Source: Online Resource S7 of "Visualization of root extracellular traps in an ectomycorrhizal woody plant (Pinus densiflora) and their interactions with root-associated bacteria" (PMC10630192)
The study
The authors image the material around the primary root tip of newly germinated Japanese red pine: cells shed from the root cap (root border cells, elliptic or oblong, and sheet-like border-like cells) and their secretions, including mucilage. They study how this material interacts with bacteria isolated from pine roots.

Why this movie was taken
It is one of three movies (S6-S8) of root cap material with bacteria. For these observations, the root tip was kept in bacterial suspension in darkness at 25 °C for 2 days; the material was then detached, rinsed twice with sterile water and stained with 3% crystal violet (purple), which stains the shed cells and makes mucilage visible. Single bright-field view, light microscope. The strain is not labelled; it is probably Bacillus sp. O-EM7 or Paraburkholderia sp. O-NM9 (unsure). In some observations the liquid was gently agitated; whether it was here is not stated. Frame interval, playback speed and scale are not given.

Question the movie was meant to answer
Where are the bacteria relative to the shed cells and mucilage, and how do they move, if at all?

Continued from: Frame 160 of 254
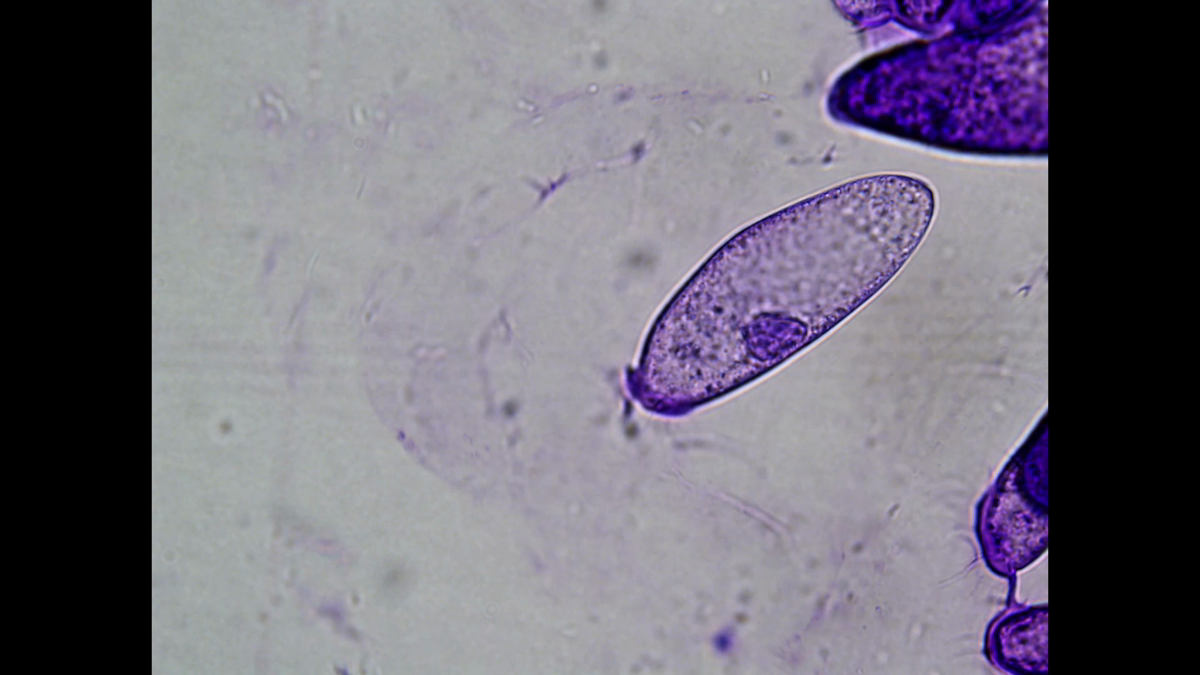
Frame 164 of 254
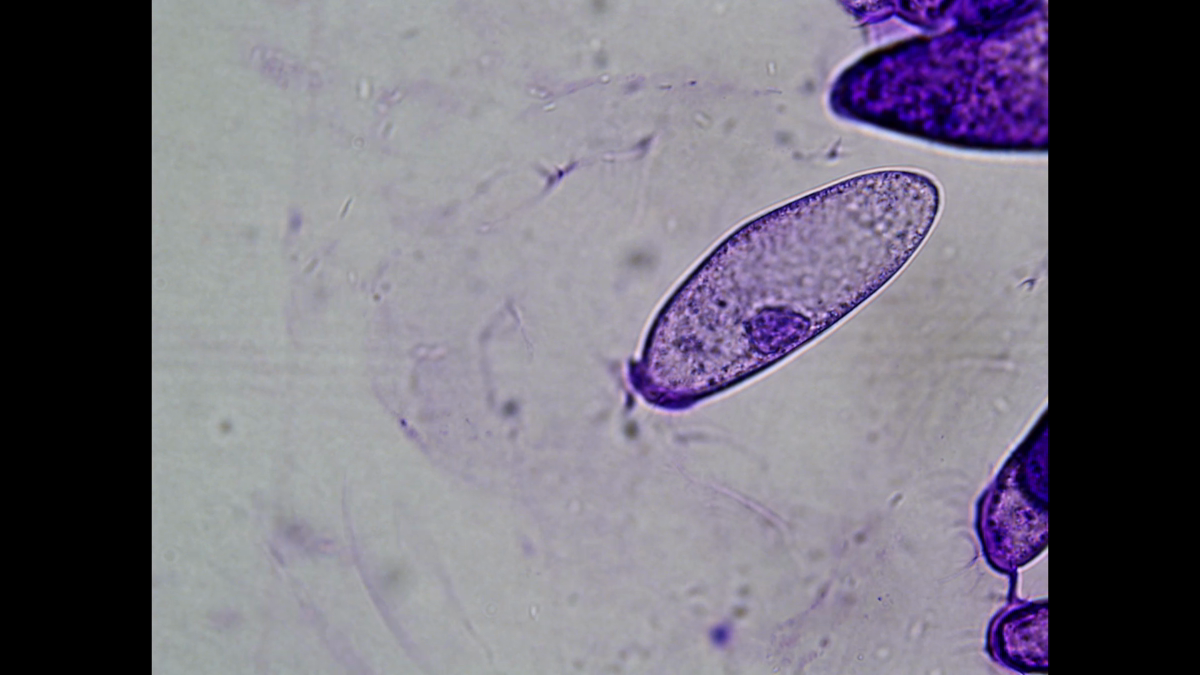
The outer mucilage swings back round the border cells, passes its resting position and carries on far the other way. The long outermost strands sweep in from beyond the field and keep advancing, and the stained film beside them is drawn the same way. The branched thread near the central border cell shifts less, and the border cells least of all. This gradient fits liquid dragging a soft gel that is tethered among the cells. Elastic recoil could help the first half of the swing, but not the part beyond rest, so the liquid has probably reversed.

One slender form in the outer mucilage travels with a neighbouring stained clump, in nearly the same direction, and sharpens into a short dark rod. It was therefore probably a defocused bacterium rather than a fibril. Its shared path favours passive carriage, and no rod clearly swims.

The central border cell and the large, dark one are nudged slightly. The central cell's nucleus moves with its wall, so the whole cell is displaced rather than its contents streaming.

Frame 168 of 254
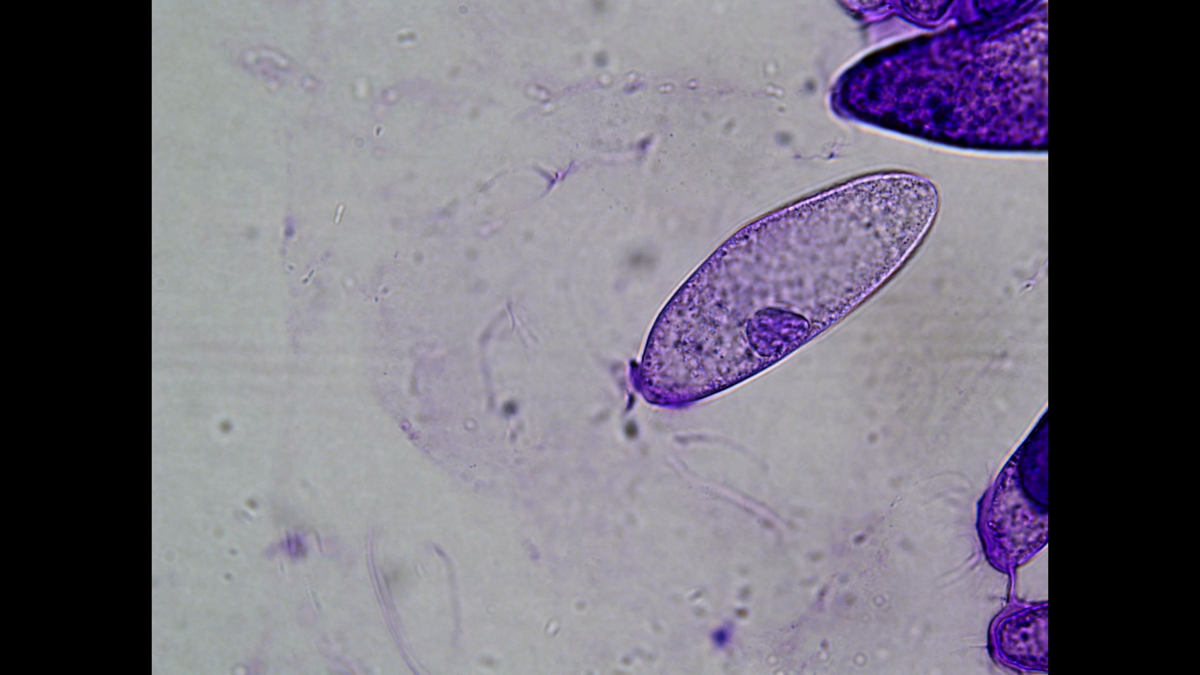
The outer mucilage continues its advance round the border cells to the farthest point yet seen, then swings back. The strands first reach deeper into the field and bend over at their ends, so that two of them appear to meet as a loop, which may be a fold in one long strand. Then the strands and the stained film with its rod cluster retreat together past where they stood at the start of the interval. Threads near the border cells move far less, so the gel remains tethered there, with pulsed liquid still the likeliest driver.

The dark rod on the outer edge turns pale as focus changes, and dark specks along the thread by the large, dark border cell become pale rods in nearly the same places. Dark and pale forms are therefore probably the same bacteria, with contrast set largely by refraction rather than differences in staining. The edge rod ends up displaced by nearly as much as its neighbouring stained clump, again fitting passive carriage; none clearly swims.

The central border cell's nucleus stays put; its altered wall and granules reflect refocusing.

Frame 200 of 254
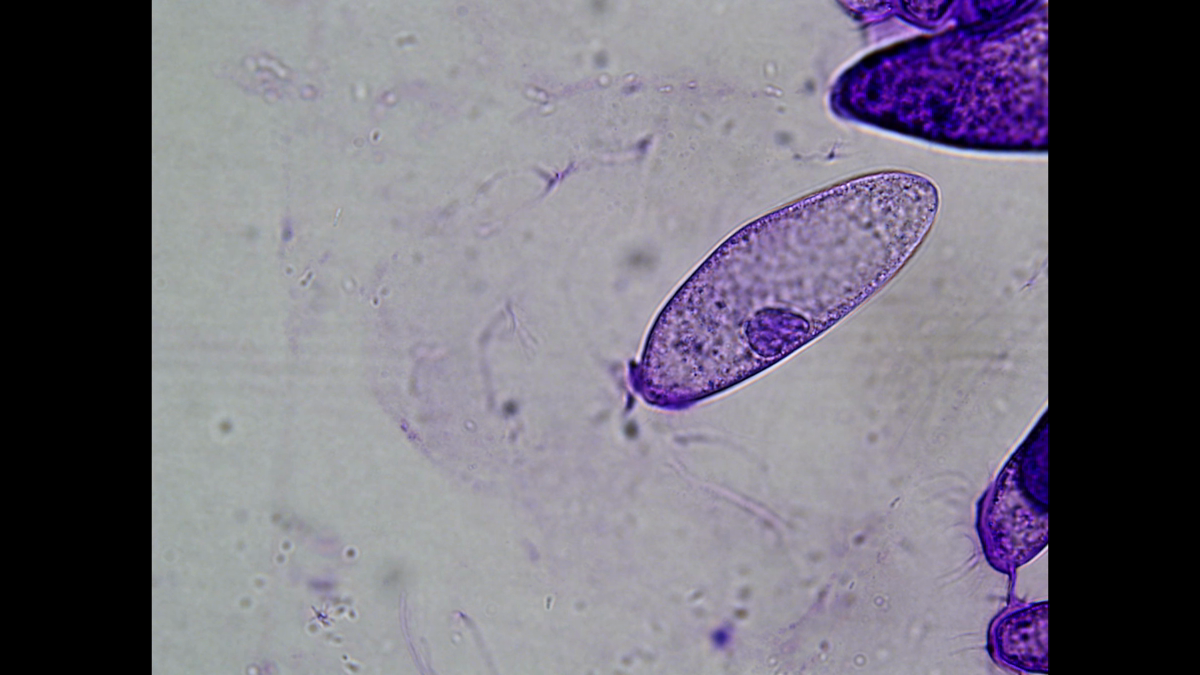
The outer mucilage relaxes back around the border cells and then rests. The strands, bent into a loop before, withdraw over the first half of the interval. The stained film follows a shorter way, while the threads by the central border cell and most of the outer edge stay almost still, as expected of a gel tethered among the cells. Recoil or reversed flow could each explain the return.

One lone rod, between the outer strands and the dense clump, moves independently of the gel. It drifts by nearly two of its own lengths against the film's direction of travel, while the specks and clump close to it stay put, and it changes from oblique to nearly end-on and then upright. It is probably free in the liquid. A slow drift with turning fits flow or Brownian motion; weak swimming cannot be excluded, but nothing like a fast, straight run is seen.

Refocusing resolves the rod cluster beside the film into short dark rods and small round bodies, which may be rods seen end-on. The cluster stays compact as it travels and then holds its place, which supports binding by mucilage or bacterial polymer. In the central border cell, granules sharpen near the wall and poles with the focus change, but then stay fixed, as does the nucleus: no streaming.

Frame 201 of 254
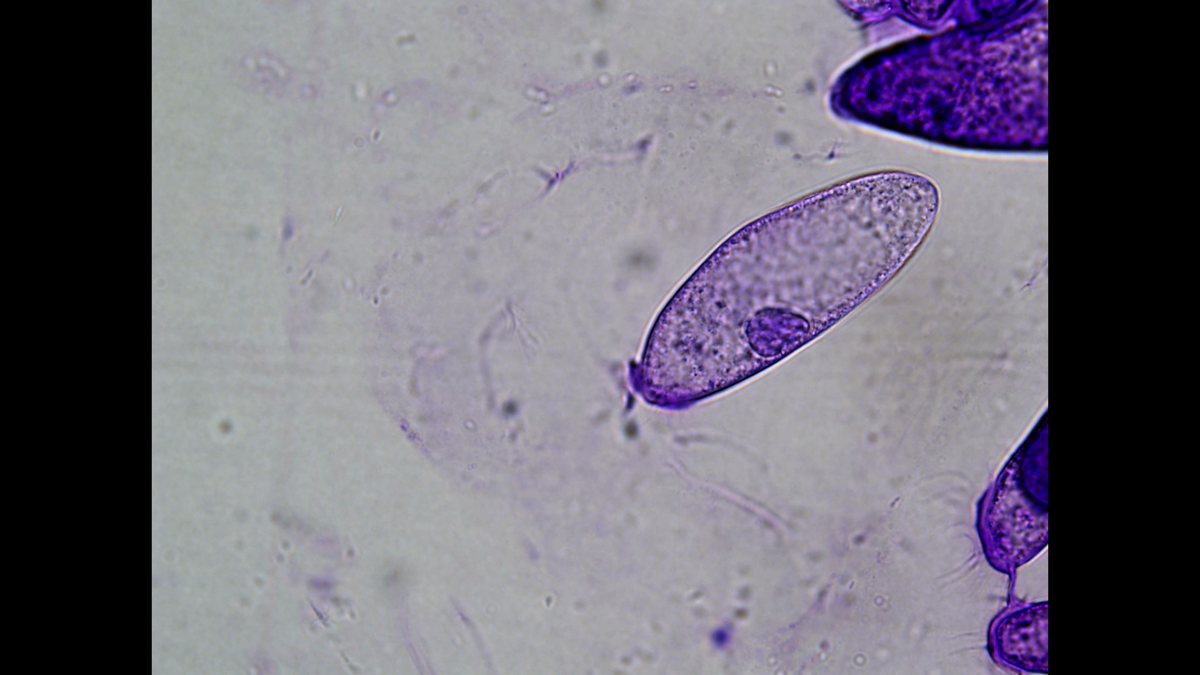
The outermost mucilage probably begins to move again here, after the rest described last time, while the gel near the border cells stays anchored. Within one frame, the rod cluster beside the stained film loses its compact, star-like form and is drawn out into thin parallel streaks, and the long strands next to it blur. The wall and granules of the central border cell keep their sharpness, so a focus change alone is an unlikely cause. Rapid displacement during the exposure fits better, probably from a new pulse of liquid.

The cluster's rods streak in a shared direction along with the neighbouring strands, as expected if they are carried together rather than swimming separately. One frame cannot show how far they travel or whether the cluster remains intact.

The branched thread, the rods along the thread near the large, dark border cell and the central cell's nucleus hold their positions, so this pull has not visibly reached the inner network.

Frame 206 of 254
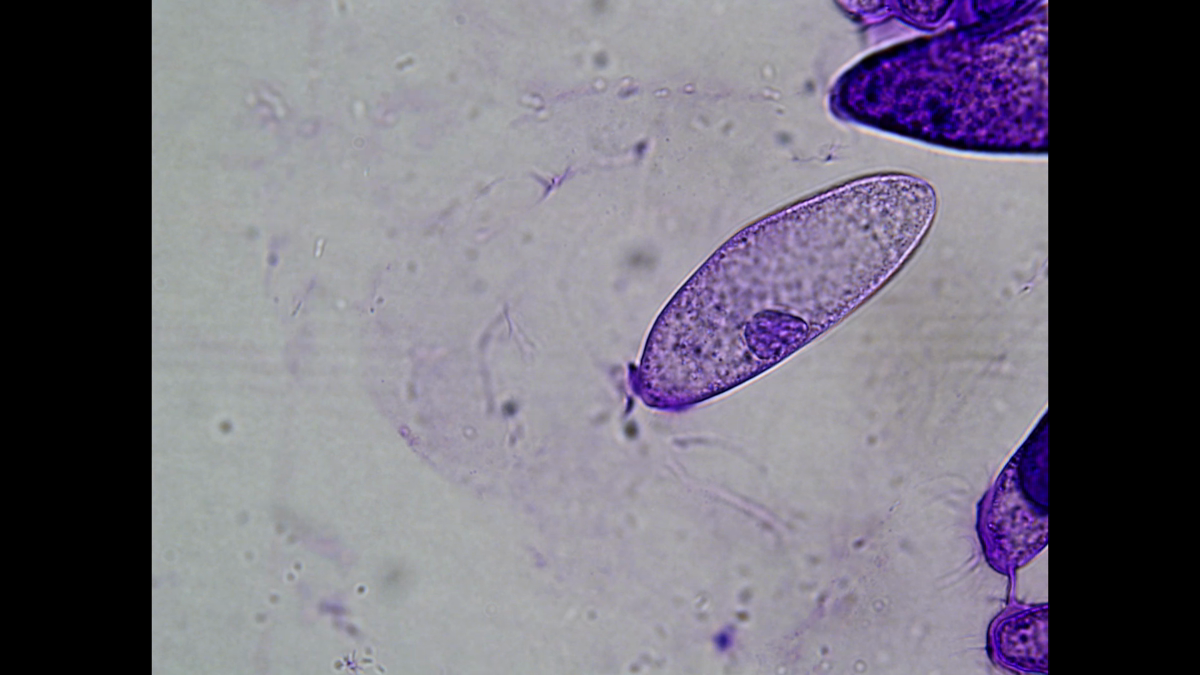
The outer mucilage makes one quick excursion and reverses past its starting position, while the inner network stays anchored. The farthest strands first sweep in with the stained film, then withdraw around the border cells until they leave the field. Small clumps along the outer edge follow the same forward-and-back path over a shorter distance, and the threads by the border cells move far less. Overshoot in a soft gel makes recoil alone less likely and points to liquid that reverses direction, possibly helped by recoil.

Near the withdrawn film, a compact, star-like rod cluster reappears, probably the one that looked streaked, so it was not drawn apart; motion, tilt or defocus could have made the streaks. Its survival fits binding by mucilage or bacterial polymer.

One pale outer rod follows the same path as its stained neighbour but travels about a fifth farther. It may sit at another depth or in a softer part of the gel; the shared direction and reversal give no sign of swimming. The central border cell's nucleus keeps its place within the wall; its altered rim and granules reflect refocusing.

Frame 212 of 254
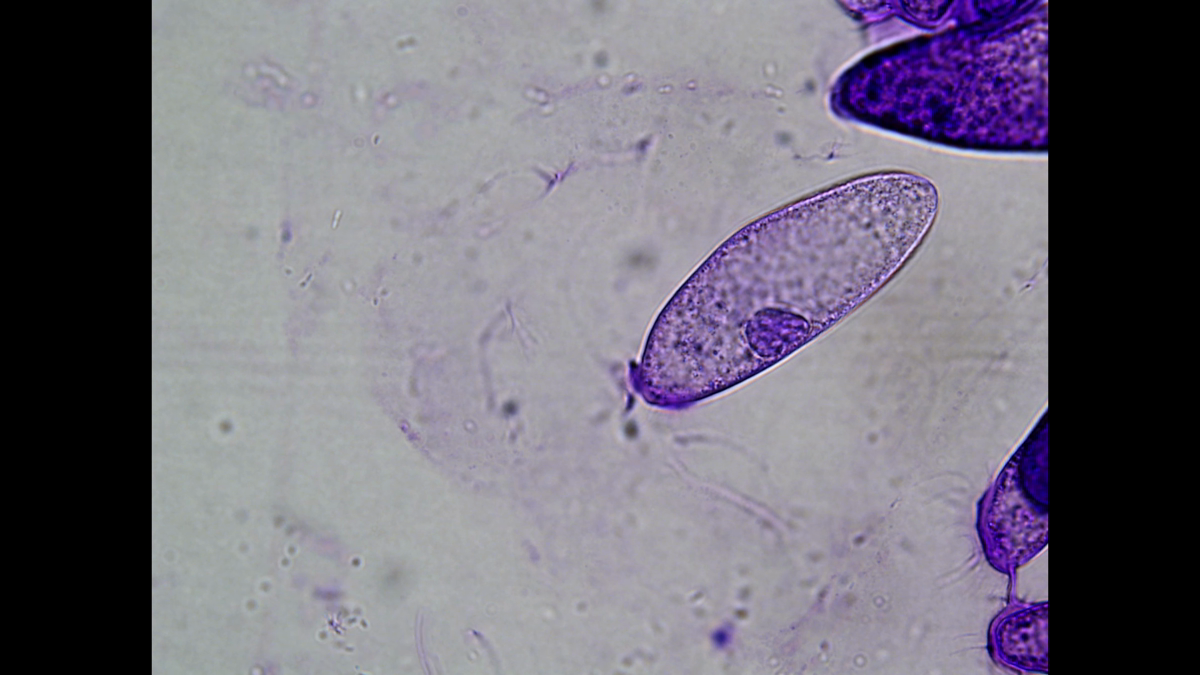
The outer mucilage swings round the border cells again, reversing the withdrawal described last time, goes a little beyond its resting position, and slips back to it. The farthest strands re-enter the field, the star-like rod cluster travels with them, and the stained clumps along the outer edge shift a shorter way. The threads by the border cells scarcely move. A swing that overshoots slightly and returns could be recoil of the gel, another reversal of the liquid, or both.

The cluster stays compact throughout, which strengthens the case that its rods are bound by mucilage or bacterial polymer. The pale outer rod again moves about a fifth farther than the stained clump near it, in almost the same direction and with its tilt nearly unchanged. The same proportion as in the last swing fits a rod embedded at a different depth or in a softer part of one gel better than a loosely held or self-propelled one, and no rod clearly swims.

The central border cell's nucleus and coarse granules hold still, so there is no sign of streaming.

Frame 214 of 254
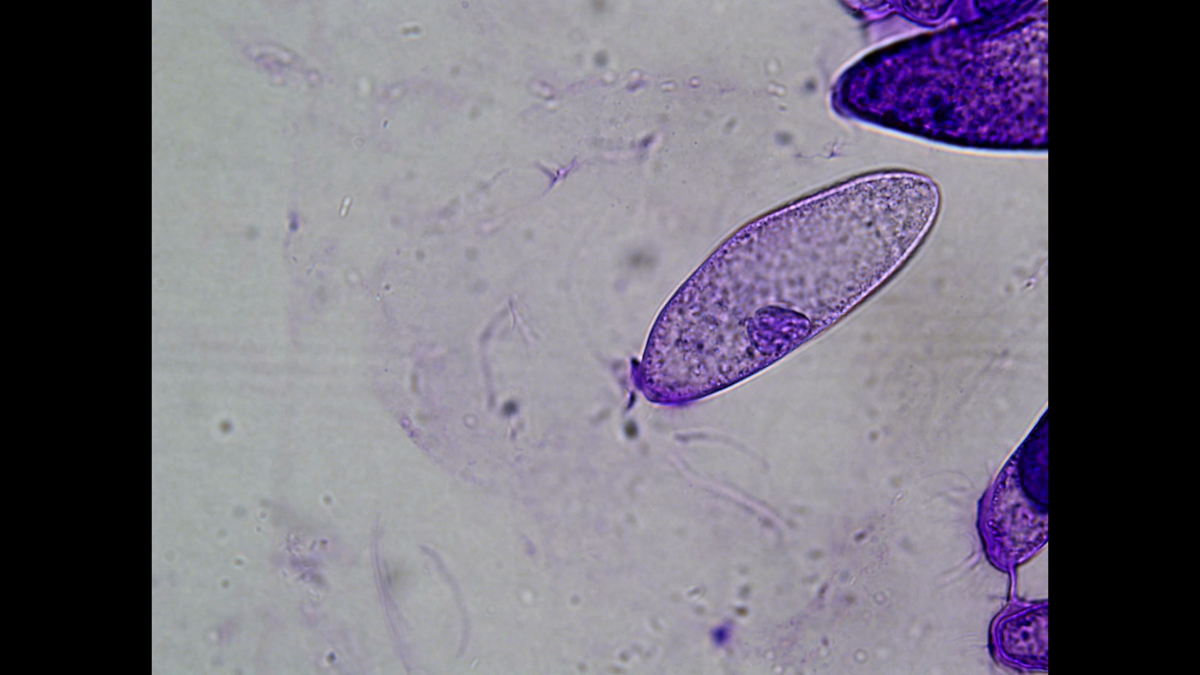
The outer mucilage is pulled again from near its resting position, and it swings around its anchorage among the border cells. In a single step, the farthest strands sweep well into the field and the stained film follows a shorter way. The clumps along the outer edge move less and in a turned direction, so together the displacements trace an arc. This supports my earlier suggestion that the gel shears or swings around its inner attachment, probably under a pulse of liquid.

The pale outer rod once more moves in the same direction as the stained clump beside it and about a fifth farther, with its tilt preserved. A constant proportion from one swing to the next is what a rod fixed in the same deforming gel would show, and nothing suggests swimming. The star-like rod cluster softens into a smear on the displaced film, which may be defocus or motion rather than dispersal.

The border cells are nudged slightly, the central cell's nucleus travelling with its wall; the changed nuclear texture reflects focus.

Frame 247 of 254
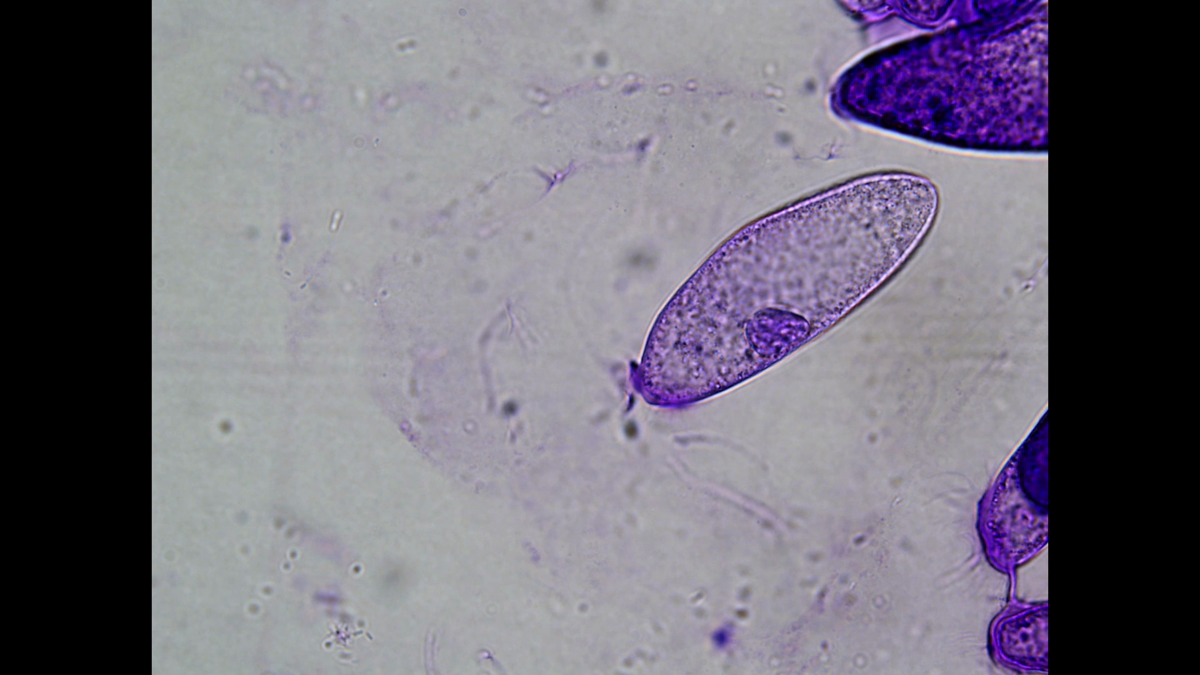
The outer mucilage swings back around the border cells soon after the last pull, then creeps ever more slowly for the rest of the interval. The outermost strands largely leave the field, the stained film follows a shorter way, and threads beside the border cells barely move. A fast return that fades into slow creep would fit a viscoelastic, tethered gel relaxing, although dying flow could look the same.

The star-like rod cluster is intact beside the film, so its softened appearance last time was defocus or motion, not dispersal. It creeps onward by less than its own width, carried with the film. The pale outer rod retraces almost the same path as its neighbouring stained clump, again as expected if both sit in one gel.

This long quiet phase gives a good test for motility: the rods along the thread by the large, dark border cell hold their positions, those around the cluster move only with it, and none clearly swims. They are probably retained, though stain may have killed them. The lone rod between the outer strands and the dense clump is now too defocused to follow reliably. The central border cell's nucleus and granules stay put, with no streaming.

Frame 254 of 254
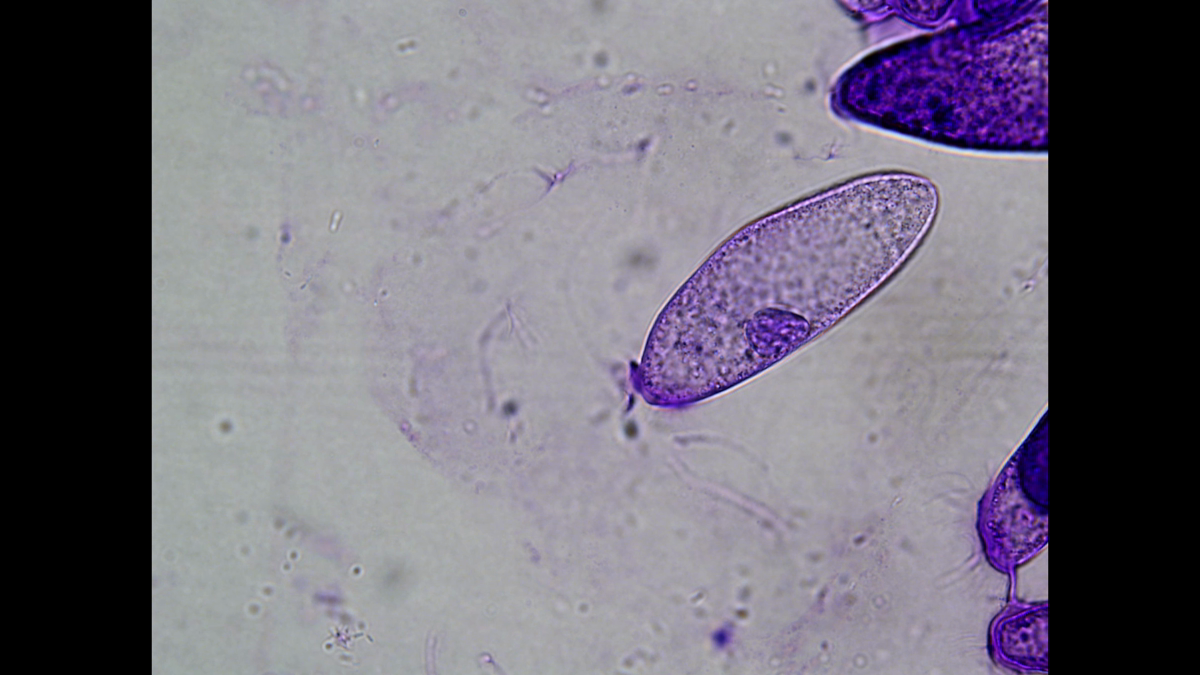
The trap stays at rest to the end of the movie: the outer film, the branched thread and the strands by the central border cell keep their places, as does that cell's nucleus. With no new pull from the liquid, nothing in the gel moves visibly on its own, which supports fluid as the driver of the earlier swings.

The pale outer rod and the rods along the thread near the large, dark border cell stay put. The star-like cluster also remains in place beside its film; the slight differences among the fine rods at its edge are too small to separate wobble from focus, and are not swimming.

Across the movie, the visible bacteria lie mostly in the mucilage around the border cells, singly or clustered, and move mainly when the mucilage moves. The exception is one lone rod beyond the stained mucilage, which drifted and turned independently of the gel. The contrast fits physical retention of the others, but cannot show whether the bacteria are alive, whether staining stopped them, or whether the root material immobilised them beforehand.

